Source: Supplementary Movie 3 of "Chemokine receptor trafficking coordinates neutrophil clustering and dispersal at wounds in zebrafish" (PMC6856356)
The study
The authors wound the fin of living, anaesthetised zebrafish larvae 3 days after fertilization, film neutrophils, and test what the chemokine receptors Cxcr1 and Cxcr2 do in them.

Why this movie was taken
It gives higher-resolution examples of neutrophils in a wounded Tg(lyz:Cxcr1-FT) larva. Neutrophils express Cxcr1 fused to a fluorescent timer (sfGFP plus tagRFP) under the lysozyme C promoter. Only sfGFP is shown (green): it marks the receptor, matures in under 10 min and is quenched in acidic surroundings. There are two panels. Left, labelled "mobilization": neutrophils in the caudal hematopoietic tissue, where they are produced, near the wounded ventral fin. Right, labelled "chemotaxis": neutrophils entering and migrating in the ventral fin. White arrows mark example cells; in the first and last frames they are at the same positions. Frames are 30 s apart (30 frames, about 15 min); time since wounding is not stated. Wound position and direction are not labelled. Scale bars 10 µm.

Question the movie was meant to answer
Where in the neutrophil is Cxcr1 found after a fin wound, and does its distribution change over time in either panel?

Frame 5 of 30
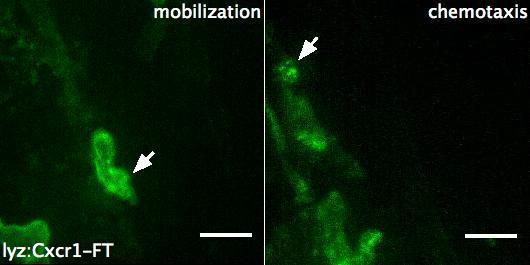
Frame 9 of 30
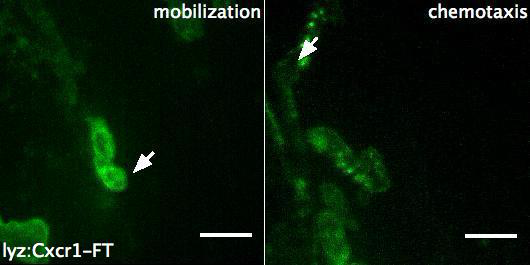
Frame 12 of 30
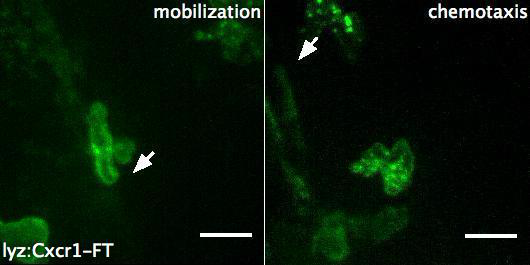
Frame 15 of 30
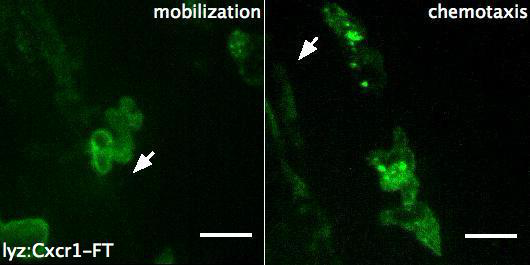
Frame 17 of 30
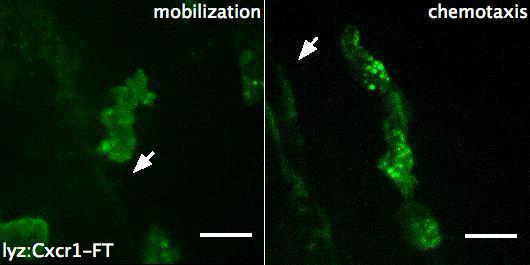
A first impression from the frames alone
Two neutrophils go from diffuse to spotted Cxcr1 as they move from the fin base into the fin. Seen: the second neutrophil is dim and mostly even at the fin base (frames 5-7), shows a row of spots as its body follows the front (frames 8-9), and has coarse clumps by frames 11-12. The lowest neutrophil is even as it crosses (frames 11-15) and finely speckled by frame 17. The arrowed cell, already spotted at the start, has the strongest spots. Inference: each cell may internalize Cxcr1 within minutes of crossing into a ligand-rich region, giving staggered transitions. This would be a within-cell change, which the panel comparison cannot supply. The main doubt is focus, because both cells look blurred before they cross.

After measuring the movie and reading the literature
Spots and sharpness rise together on fin entry
Two of two wound-bound immune cells look smoother at the fin base than inside the fin, but both are also blurrier there, so this movie cannot show whether they took in their receptor while crossing, a step the authors already report.

What cannot be settled comes first: without z-stacks or a membrane marker, the receptor's state before crossing cannot be read in either cell.

When a zebrafish fin is wounded, neutrophils leave the blood-forming tissue and crawl into the fin. Cxcr1 can move from their surface into vesicles, seen as green spots. The first reader saw two cells turn spotted as they entered.

The change in appearance is real for the second cell. It shows diffuse signal with a bright mass at the base, a row of spots in frames 8-9 and clumps by 11-12. In all eight frames 11-18 it scores above a smooth, membrane-labelled reference cell (0.147-0.185 against 0.116-0.137). For the lowest cell the timing is only partly right: frames 13 and 15 are at the smooth level and 16-18 above it, but frame 14 is already high (0.163), and much of the cell is hazy in 17-18.

Sharpness changes with the spots. The edge measure rises about 1.5-fold in two of two cells as they cross. I blurred spotted frames to base sharpness and got values at or below the base. A power check undid that argument: a smooth cell blurred the same way gives the same values. The base frames therefore say nothing about whether vesicles were already there.

Other movies pull both ways. In Movie 2, Cxcr1 cells are spottier in the fin than in the blood-forming tissue in three of three sharpness-matched bins, against a pure focus account. Cxcr2, reported to stay on the membrane, rises in three of three bins too, with only 6-11 fin cell-frames per bin, so part of the rise is not Cxcr1-specific. In one Movie 7 frame, fin cells exceed blood-tissue cells before any wound (0.128, n=17; 0.105, n=14), and pooled fin cells barely change after it. Ligand matters: without Cxcl8a, fin cells score 0.092; without Cxcl8b, 0.143.

The authors already state the conclusion: internalization starts at mobilization and continues in the fin. Fig. 1c appears to show these cells at frames 11 and 22, after the crossing. Fig. 2 plots contrast by place, ligand and distance; Supplementary Fig. 1 compares methods on static cells. I found no per-cell time course through entry.

Internalization in the fin rests on the paper's experiments. Whether these two cells switched in these frames stays open, at roughly even odds between clarity and real uptake. A per-cell clock is only an idea, resting on frames 15-18 of one cell.

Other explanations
1) Ligand-driven internalization of a substantial part of Cxcr1 during these frames (about 40%). For: matched-sharpness Movie 2 result above; fin Cxcr1 is smoother with Cxcl8a knockdown (0.092, 47 cell-frames) than with Cxcl8b knockdown (0.143, 44) at similar edge (0.0210, 0.0222; one larva each shown). The lowest cell is at smooth-reference level in frames 13 and 15 and above it in 16-18. Against: its frame 14 is already 0.163; Cxcr2 also rises at matched sharpness in 3 of 3 bins (0.085/0.089, 0.089/0.116, 0.103/0.132; fin n 6, 11, 7), so part of the rise is not Cxcr1-specific; the authors place the first internalization at mobilization, before entry, and several CHT-panel cells are spotted by frames 21-30.
2) Folds, overlap or shape change counted as spots (about 13%): clumped shapes in frames 11-14, and shape could explain the Cxcr2 rise. Against: discrete round puncta in the second cell.
3) Display scaling or bleaching (about 2%): fixed fin-base structures only fade gradually.

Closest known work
PMC6856356 (source; opened): same larva, cells and claim of internalization upon entry. Differs only in giving no per-cell timing across the fin base and no focus control for these cells.
PMC6321254 (opened passages): CXCL8 internalizes CXCR1/CXCR2 on isolated human neutrophils, 1 h endpoint; no tissue entry.
PMC9038224 (opened passages): review citing the source for rapid Cxcr1 internalization at aggregates, and CXCR2 internalization in mouse swarms via GRK2; no staggered per-cell transition in passages read.
PMC7372224 (abstract opening only): zebrafish swarming by LTB4; no receptor trafficking in the part seen.
Left as new: nothing shown; only the untested idea of a per-cell clock.

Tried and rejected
Blur matching as evidence for pre-existing spots: rejected after a power check, because a smooth cell blurred alike gives the same values. Sharpness alone as the explanation of the Movie 2 difference: not supported, since fin exceeds CHT in 3 of 3 matched bins. Front versus rear of the second cell, frames 8-10: front sharper and spottier, predicted by both readings. GLCM contrast at 3 px rises from 0.51-0.63 (frames 3-7) to 1.09-1.74 (frames 12-18) but scales with brightness; the brightness-normalised 1-px version is flat. Movie 7 all-fin pooling before and late after wounding is nearly unchanged (0.124, 0.126), which fails to show the reported wound effect, although the same index separates the Movie 5 morpholinos. Movie 4 entries too poorly resolved to score. A check returned no output and was rewritten. Movie 2 counts are cell-frames with repeats, and its Cxcr2 fin-base line was drawn by hand.

